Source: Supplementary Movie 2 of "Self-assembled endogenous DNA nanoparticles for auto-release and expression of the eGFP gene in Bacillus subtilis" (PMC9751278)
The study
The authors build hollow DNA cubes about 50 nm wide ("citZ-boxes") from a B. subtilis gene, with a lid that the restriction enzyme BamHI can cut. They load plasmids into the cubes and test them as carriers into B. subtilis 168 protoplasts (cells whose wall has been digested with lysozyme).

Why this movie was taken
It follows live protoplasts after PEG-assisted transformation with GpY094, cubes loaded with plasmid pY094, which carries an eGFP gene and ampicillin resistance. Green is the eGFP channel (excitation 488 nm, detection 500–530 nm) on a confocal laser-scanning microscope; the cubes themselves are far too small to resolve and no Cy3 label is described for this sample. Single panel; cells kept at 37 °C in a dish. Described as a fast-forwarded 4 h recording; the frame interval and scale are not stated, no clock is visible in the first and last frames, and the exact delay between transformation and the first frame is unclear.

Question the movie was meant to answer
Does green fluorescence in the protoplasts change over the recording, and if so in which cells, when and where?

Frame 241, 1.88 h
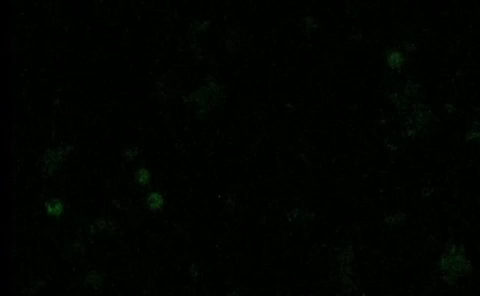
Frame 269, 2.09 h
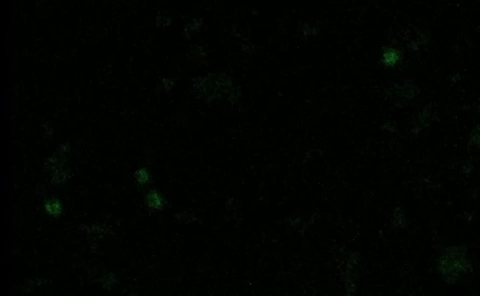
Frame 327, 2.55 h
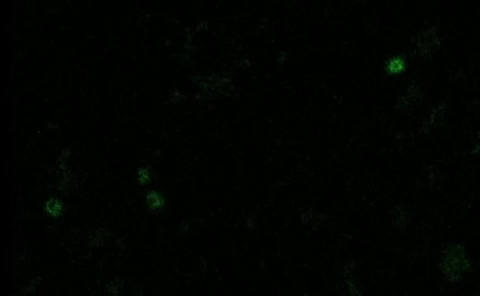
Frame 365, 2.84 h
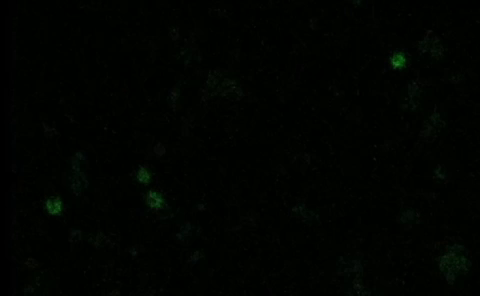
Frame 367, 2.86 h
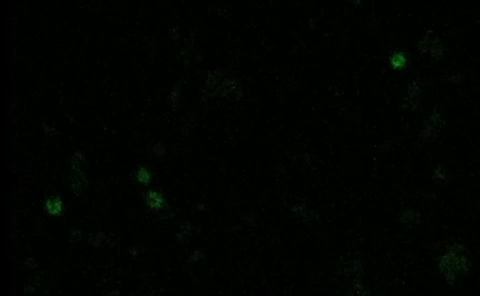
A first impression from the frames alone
One protoplast gains several-fold eGFP-channel signal after a flat early period. Seen: this cell was already weakly bright. It shows no lasting rise until about 2.1 h, then each in-focus peak exceeds the last, reaching about four and a half times its first level, and the high level survives several distinct scans. The last gains (3.23 and 3.41 h) come with little sideways movement. The large body and faint patches do not rise with it, so a gain change is unlikely. Inference: sustained eGFP synthesis from pY094, perhaps delayed by slow release of plasmid from the cube or by plasmid copy-up. A move toward the focal plane probably contributes.

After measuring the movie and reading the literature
One protoplast brightens more than its neighbours
Over a four-hour recording, 1 of 4 bright wall-less Bacillus cells became about four and a half times brighter in green while the other 3 rose about 1.2- to 1.5-fold; part of its gain probably reflects a drift in focus, and the paper already reports an overall rise.

The decisive tests cannot be run: no z-stack, no matched control movie, no translation block. What is seen is that 1 of 4 bright protoplasts, in the only live movie, becomes about 4.4 times brighter in one confocal plane, and the other 3 end 1.2-1.5 times brighter.

The movie is thinner than it looks. It holds 17 separate scans, frozen for unequal times. The first fills frames 1-164, so most of the apparent flat early period is one still. The next six scans vary from 1.15 to 1.71 times the first. Scan 8 reaches 2.0, scan 10 3.4, and the last three 4.1-4.7, with deep dips at scans 9 and 13. Playback hours may not be real hours.

It is not a gain change, because the rest of the field is constant. Focus is the serious rival. The upper cell moves up to 8.5 pixels between scans while the others stay nearly still, and it sharpens as it brightens (rho 0.71). A sphere-and-slice model shows that starting one radius out of plane could give 1.6- to 4.7-fold. Against focus alone, all 6 early-late scan pairs with matched sharpness rise, by a median of 1.8-fold, and a rise of 2.5-fold (1.6-4.0) remains after adjusting for three blur measures. But the brightest late scans have no early sharpness match, and several pairs across the whole movie fall. Of the stationary cells, only one clearly rises without signs of better focus; one also sharpens, and one loses significance after adjustment. I think a true two- to three-fold rise plus a focus contribution is most likely, about 60%.

The cause is untested. The dark untransformed and empty-box controls belong to another plasmid's experiment, at about an hour. The plasmid is listed as an AsCpf1-T2A-GFP fusion, a mammalian-style design. In E. coli, stress raises green autofluorescence by a route needing protein synthesis, so the proposed translation block would not separate it from eGFP. Release delay has no test here, nor has copy-up; the paper lists pY094 as high copy but says the similar pX461 has no independent replicator in B. subtilis.

The source paper already says that cells in this movie brighten gradually, and plots a slow phase then a near-doubling by 4 h. The four cells summed also give 1.98-fold, 69% of the gain from this one; since the figure is labelled n=3 experiments, the match may be chance. What is left is one cell's trace and its unequal share. Heterogeneous GFP in B. subtilis is known, so interest is low.

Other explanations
1. Focus alone (about 25%). For: sharpening, lateral wandering, dips at scans 9 and 13; a sphere-and-slice model gives 1.6-4.7x for a start one radius out of plane, depending on section thickness and label distribution. Against: all 6 sharpness-matched early-late pairs rise; adjusted rise remains; cell C rises while not sharpening.
2. Autofluorescence as the source of a true rise (about 15%). For: one green channel; PMC6092379 shows stress-raised green autofluorescence in E. coli that needs protein synthesis; pY094 is listed as huAsCpf1-T2A-GFP (map), and T2A fusions are designed for mammalian cells (established knowledge). Against: untransformed and empty-box cells are dark in green (Fig. 7), but that is with pX461, at about 60 min for the transformed sample, not a 4 h pY094 control.
3. Gain or display change (below 3%): constant field; unequal changes between cells.
4. Replacement by another cell between scans (about 5%): steps up to 8.5 px at unknown intervals; no other bright object nearby.
5. Delayed release or plasmid copy-up: untestable here. Fig. 6 lists pY094 as high copy, but the text says the similar pX461 has no independent replicator in B. subtilis; pY094 replication in B. subtilis is not tested in the text I read.
These overlap and are not meant to sum to one.

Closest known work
Nearest: PMC9751278 (source, opened): same movie, same late rise at sample level. Left as new: only the trace of 1 cell and its 69% share of a 4-cell gain.
PMC6117926 (opened, passages): strongly heterogeneous GFP in B. subtilis; stable reporters in ordinary cells rather than plasmid-transformed protoplasts.
PMC6092379 (opened, passages): stress-raised green autofluorescence in E. coli, needing protein synthesis; a rival, different species and stress.
PMC4912516 (opened): plasmid GFP in wall-less Mycoplasma, 7-day colonies; no time course seen in the passages read.
PMC7582836 (opened, passages): protoplast enlargement review; no GFP time course found.
PMC8849057 (abstract only): time-lapse screen for heterogeneous expression in B. subtilis.

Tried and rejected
A check and the comparison rows of a check used wrong start positions and a first-scan average including codec fade-in; replaced by checks. A check failed with a script error, rerun as a check. My earlier matched-sharpness pairs (scans 3 and 16, 14 and 16) were hand-picked; now replaced by all pairs. My earlier statement that the stationary cells rise at steady focus was too strong and is narrowed to cell C. Lateral step size did not significantly predict brightness jumps (rho 0.28, p=0.28), nor did detrended residuals follow sharpness (rho 0.30, p=0.25), so the focus share is plausible, not demonstrated. Gain change rejected. Seventeen scans would fit one per 15 min over 4 h (inference); frame 269 would then be 1.75 h and frame 327 2.25 h, so the playback times may be wrong.

